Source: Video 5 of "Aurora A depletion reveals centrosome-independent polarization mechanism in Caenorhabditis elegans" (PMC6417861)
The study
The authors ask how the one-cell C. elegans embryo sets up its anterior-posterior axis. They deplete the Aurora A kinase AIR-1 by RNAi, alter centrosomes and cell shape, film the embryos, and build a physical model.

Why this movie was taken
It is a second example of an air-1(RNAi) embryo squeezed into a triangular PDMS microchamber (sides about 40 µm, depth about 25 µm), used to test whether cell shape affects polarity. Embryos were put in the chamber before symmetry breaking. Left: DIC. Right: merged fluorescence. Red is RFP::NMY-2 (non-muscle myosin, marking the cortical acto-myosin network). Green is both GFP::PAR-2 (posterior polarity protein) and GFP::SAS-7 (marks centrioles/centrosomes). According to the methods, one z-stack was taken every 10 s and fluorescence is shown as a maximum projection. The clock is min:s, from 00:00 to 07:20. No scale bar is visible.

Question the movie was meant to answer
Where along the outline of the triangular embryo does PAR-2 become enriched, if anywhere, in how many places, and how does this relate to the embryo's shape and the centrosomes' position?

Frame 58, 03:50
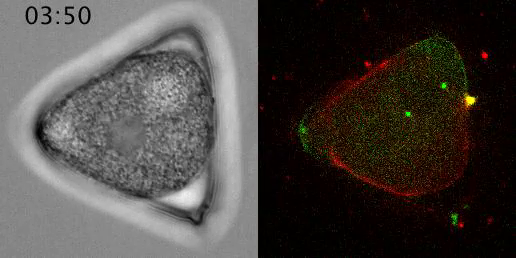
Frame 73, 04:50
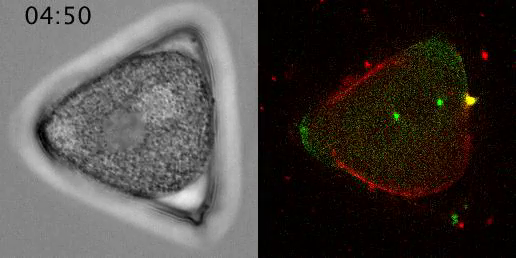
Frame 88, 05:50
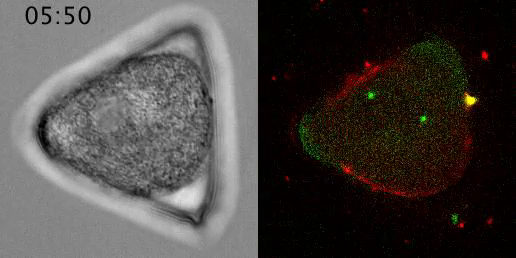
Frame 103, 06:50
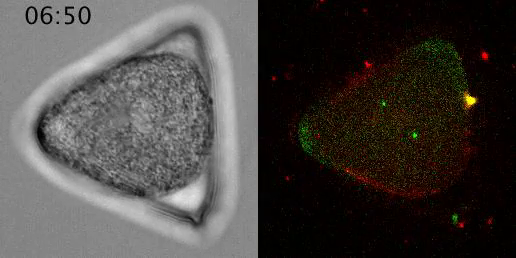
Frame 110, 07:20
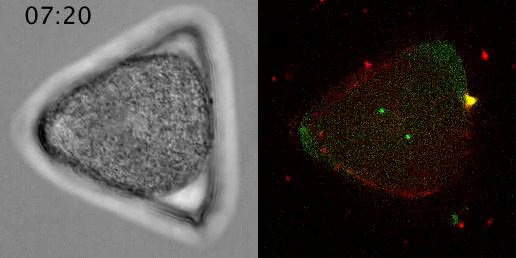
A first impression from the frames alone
Abrupt, one-sided swing of the centrosome pair that slow cytoplasmic rotation cannot account for. Seen: between 05:20 and 05:40 the centrosome on the maternal side jumps toward the upper left cortex by about 6-7 µm (inference, using the ~40 µm chamber side as ruler). The other moves less than half as far and their projected separation grows. The maternal pronucleus shifts the same way. Before and after, the pair moves gradually, and the notes put cytoplasmic drift near 1 µm/min. A displacement this large in at most 20 s is many times faster, so passive rotation with the cytoplasm is insufficient. Inference: a brief imbalance of cortical or nuclear dynein pulling, or release of a tether, even though AIR-1-depleted asters are expected to be weak. The motile centrosome ends beside NMY-2-rich cortex, not beside a PAR-2 domain. A sudden tilt of the complex is the main alternative.

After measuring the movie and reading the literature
One centrosome darts straight toward the cell edge
In one worm egg depleted of Aurora A and squeezed into a triangular well, one of the two centrosomes moved about 6.5 µm toward a flat side of the cell in 20 seconds and then drifted partly back; what moved it is untested.

What cannot be decided here comes first. The movie has no microtubule or motor label, is a z-projection and is sampled every 10 s, so the force is untested. Shuffling the centrosome's own steps gives a run this long in 6.8% of trials, so its occurrence is not statistically exceptional. There is one event, in 1 of 5 movies and 1 of 3 air-1(RNAi) movies.

When the two pronuclei of a worm zygote meet, they and the centrosomes centre and rotate as one complex, driven by dynein. In this embryo the maternal-side centrosome makes two steps, 15.5 and 16.1 px, in similar directions between 05:20 and 05:40: 31 px, about 6.5 µm. Its median step is 5.1 px and the next largest 20 s displacement 18.7 px. The partner moves 12.8 px another way. The 05:30 image exists, and debris and DIC background are steady.

The move is 31 px along the normal to the upper-left cortex and 3 px along it. The centrosome goes from 11 to 4 µm from that cortex and returns unevenly to about 8 µm by 07:20. The centrosome axis turns 35° while the pronuclear axis turns about 3°; the latter turns about 38° in the next 50 s. Peripheral cytoplasm hardly moves. Slow bulk drift is therefore insufficient, and tilt alone cannot produce the move.

Several measurements count against a special event. The pair turns about 170° over the movie. The same centrosome made 10-12 px steps earlier, one a lunge to the same side and back; its partner makes a 12 px step at 06:30. A control in the same kind of chamber makes a 15 px step and 21.7 px in 20 s; the other three movies reach 15-16 px. A patch over the maternal pronucleus may move almost as fast as the centrosome in the first 10 s, but that match is at the noise floor.

I favour a brief pull on one aster, most simply by the nearby cortex (about 50%), over a large step of ordinary rotation by nuclear or cytoplasmic dynein (about 33%).

The source figures showing this experiment give only first and last centriole positions, and the passages found do not mention the move. The nearest paper opened shows that rotation depends on GPR-1/2 and dynactin; single cortical pulls are known from anaphase. What remains new is a single excursion in one AIR-1-depleted, confined embryo.

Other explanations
1. Ordinary complex rotation with an unusually large step, driven by nuclear-envelope or cytoplasmic dynein: ~33%. For: 170° of turning in one direction, 10-12 px steps elsewhere, 15 px step in the control chamber, shuffle 6.8%. Against: path along cortical normal, partial return.
2. Tether release: ~7%; not separable from the above at 10 s.
3. Axial tilt as whole cause: ~5%. Projected motion is a lower bound on 3-D motion. A ~37° tilt beforehand could explain the growth in separation, but the displacement is mostly perpendicular to the pair axis. z was not available.
4. Bulk flow or cortical contraction: ~4%; peripheral patches move 0-3 px, mostly not in the jump direction, but a small lower-edge notch appears in DIC around then, and flow beside B is unresolved.
5. Stage/focus step, missing frame or identity swap: <1%.

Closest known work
Nearest: PMC5552355 (opened, passages): dynein drives centration and rotation of the nucleus-centrosome complex, and rotation needs GPR-1/2 and, in parallel, dynactin CAP-Gly. Same: pre-envelope-breakdown movement and candidate forces. Left as new: one large one-sided excursion, toward a flat side, in one AIR-1-depleted confined embryo.
PMC5838244 (opened, part): forces on the aster pair, cortical pull partly opposing centring; averaged A-P motion.
PMC2924899 (opened, passages): single cortical pulling events as invaginations (~0.9 µm/s), rising in anaphase, none in metaphase; later stage.
PMC13712525 (opened, passages): let-99(RNAi) gives earlier onset of spindle rocking; other gene and stage.
Abstract only: PMC10627822, PMC9799973. Eight searches found no paper on sudden centrosome moves in air-1(RNAi); the search covers titles and abstracts of open papers only.

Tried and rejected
Missing 05:30 time point (present); stage or focus step (debris, DIC background and sharpness flat); identity swap (spots stay >45 px apart during the event); slow bulk drift (peripheral patches nearly still; matcher recovers a planted 8,13 px shift); pure axial tilt (direction). Automatic tracks of Videos 1 and 2 first failed or merged and were redone. Not settled: granule speed beside B (matching at noise floor), z motion, force source.

